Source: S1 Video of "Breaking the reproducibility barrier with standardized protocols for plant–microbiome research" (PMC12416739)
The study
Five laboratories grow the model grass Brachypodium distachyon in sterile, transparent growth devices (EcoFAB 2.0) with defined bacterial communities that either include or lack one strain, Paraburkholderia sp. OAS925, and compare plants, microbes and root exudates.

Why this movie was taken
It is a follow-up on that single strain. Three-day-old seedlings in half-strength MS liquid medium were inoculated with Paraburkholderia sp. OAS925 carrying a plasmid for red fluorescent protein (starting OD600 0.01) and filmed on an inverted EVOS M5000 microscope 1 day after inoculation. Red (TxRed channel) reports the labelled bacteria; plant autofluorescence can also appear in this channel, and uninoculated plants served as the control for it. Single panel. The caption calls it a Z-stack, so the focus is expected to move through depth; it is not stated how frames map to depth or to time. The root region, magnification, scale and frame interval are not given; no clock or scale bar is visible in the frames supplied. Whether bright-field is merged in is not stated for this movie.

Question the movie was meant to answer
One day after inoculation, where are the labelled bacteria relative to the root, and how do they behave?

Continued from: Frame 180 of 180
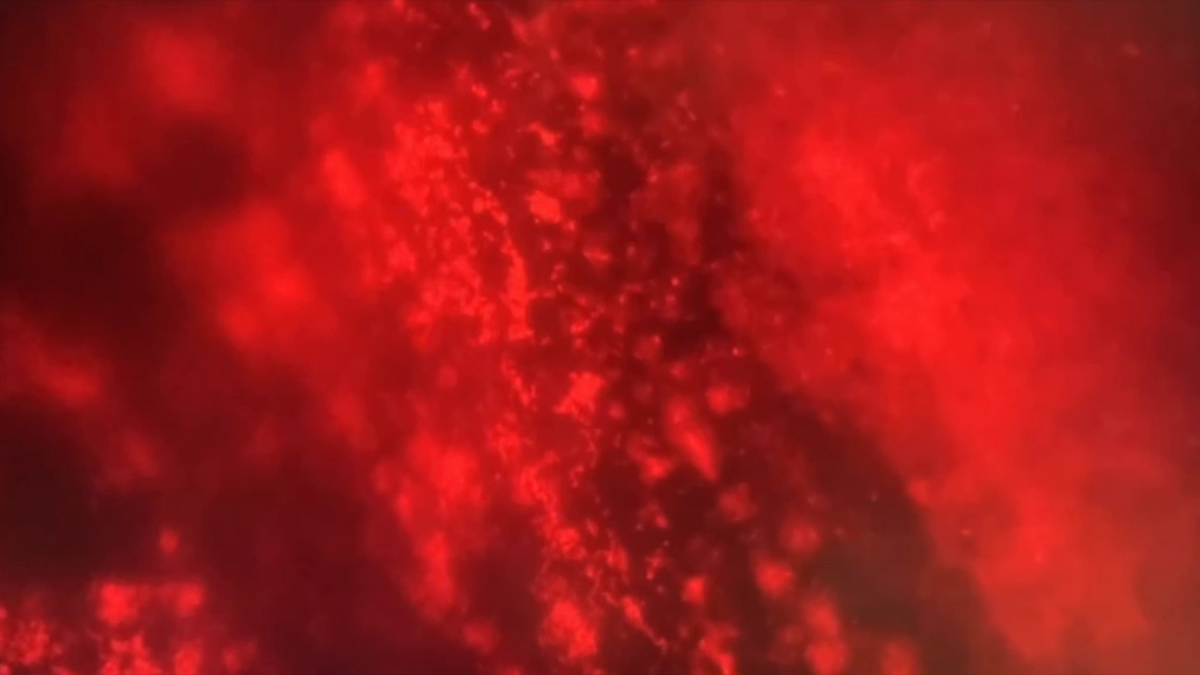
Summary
Brachypodium roots are known to release exudates that feed nearby bacteria, and one day after inoculation RFP-labelled Paraburkholderia sp. OAS925 forms a dense population in two states. Frame numbers are the only timeline, and most changes in the clumps follow focus rather than growth. In frame 1, clumps merge into a hazy mass beside a broad, smooth band. By frame 40, clumps around dark pockets resolve into cell-sized grains, while loose cells travel through the gaps. By frame 102, separate aggregates and a straight-sided block appear, along with single rods about 2-3 µm long. From frames 118 to 141 the block tapers and becomes grainy, and cells around the pockets blur as those nearer the band sharpen. Between frames 83 and 180 the sharpest zone moves roughly 70 µm toward the band, until many small clumps stand out on the near side of the gap and grains appear at the band's margin. Aggregates keep their arrangement throughout, and the whole scene, band included, slides about 10 µm as one piece after frame 63, probably a shift of stage or sample. The settled layer is therefore thick and probably sloping, as a root flank would be. Matrix may bind it, but was not labelled.

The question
The movie answers this partly. OAS925 cells occur both as anchored aggregates, 5-10 µm or larger, and as loose single cells or pairs between them. Many loose cells can be followed from frame to frame: they keep their direction more than random Brownian motion would, cover up to about 20 µm (frames 33-71), and take paths largely independent of their neighbours'. This makes swimming probable, although the frame interval is unknown, so speeds cannot be given, and local flow is not fully excluded. The focus moving toward the band between frames 83 and 180 fits bacteria coating a sloping root surface. However, no root cell outlines appear, and the band could be root autofluorescence, out-of-focus bacteria or both; a beaded string over it in frames 174-180 suggests that at least some settled bacteria lie on or in front of it. Attachment to the root is not shown, and neither are growth, recruitment or dispersal. A bright-field or wall-stained image, and the uninoculated control, would be needed.

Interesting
1. Persistent dark pockets, roughly 25-40 µm wide, hold few bacteria and stay dark from frame 1 to 180, apart from loose specks crossing the smaller one early on. They could be bare root surface, mucilage or unlabelled plant cells. The pockets are clear, but their cause is uncertain. A non-red wall stain and a mucilage-binding lectin could tell these apart.

2. Late cells form beaded strands that run roughly along the band's length (frames 164 and 180). In the same study's movie at three days, this strain lies in long files along the root axis, so early cells may already be collecting along cell junctions. My confidence is low, because focus and chance alignment could contribute. Confocal stacks with stained walls could measure how often cells lie over junctions.

3. Small, discrete clumps occupy the gap side of the layer in frame 180, among moving cells. Each might grow from one founder, or free cells might gather into it. Their presence is fairly certain, but their origin is unknown. Inoculating a mixture of two differently labelled OAS925 strains would help: single-label clumps suggest clonal growth, mixed ones suggest gathering. Non-motile mutants could test whether swimming is needed.

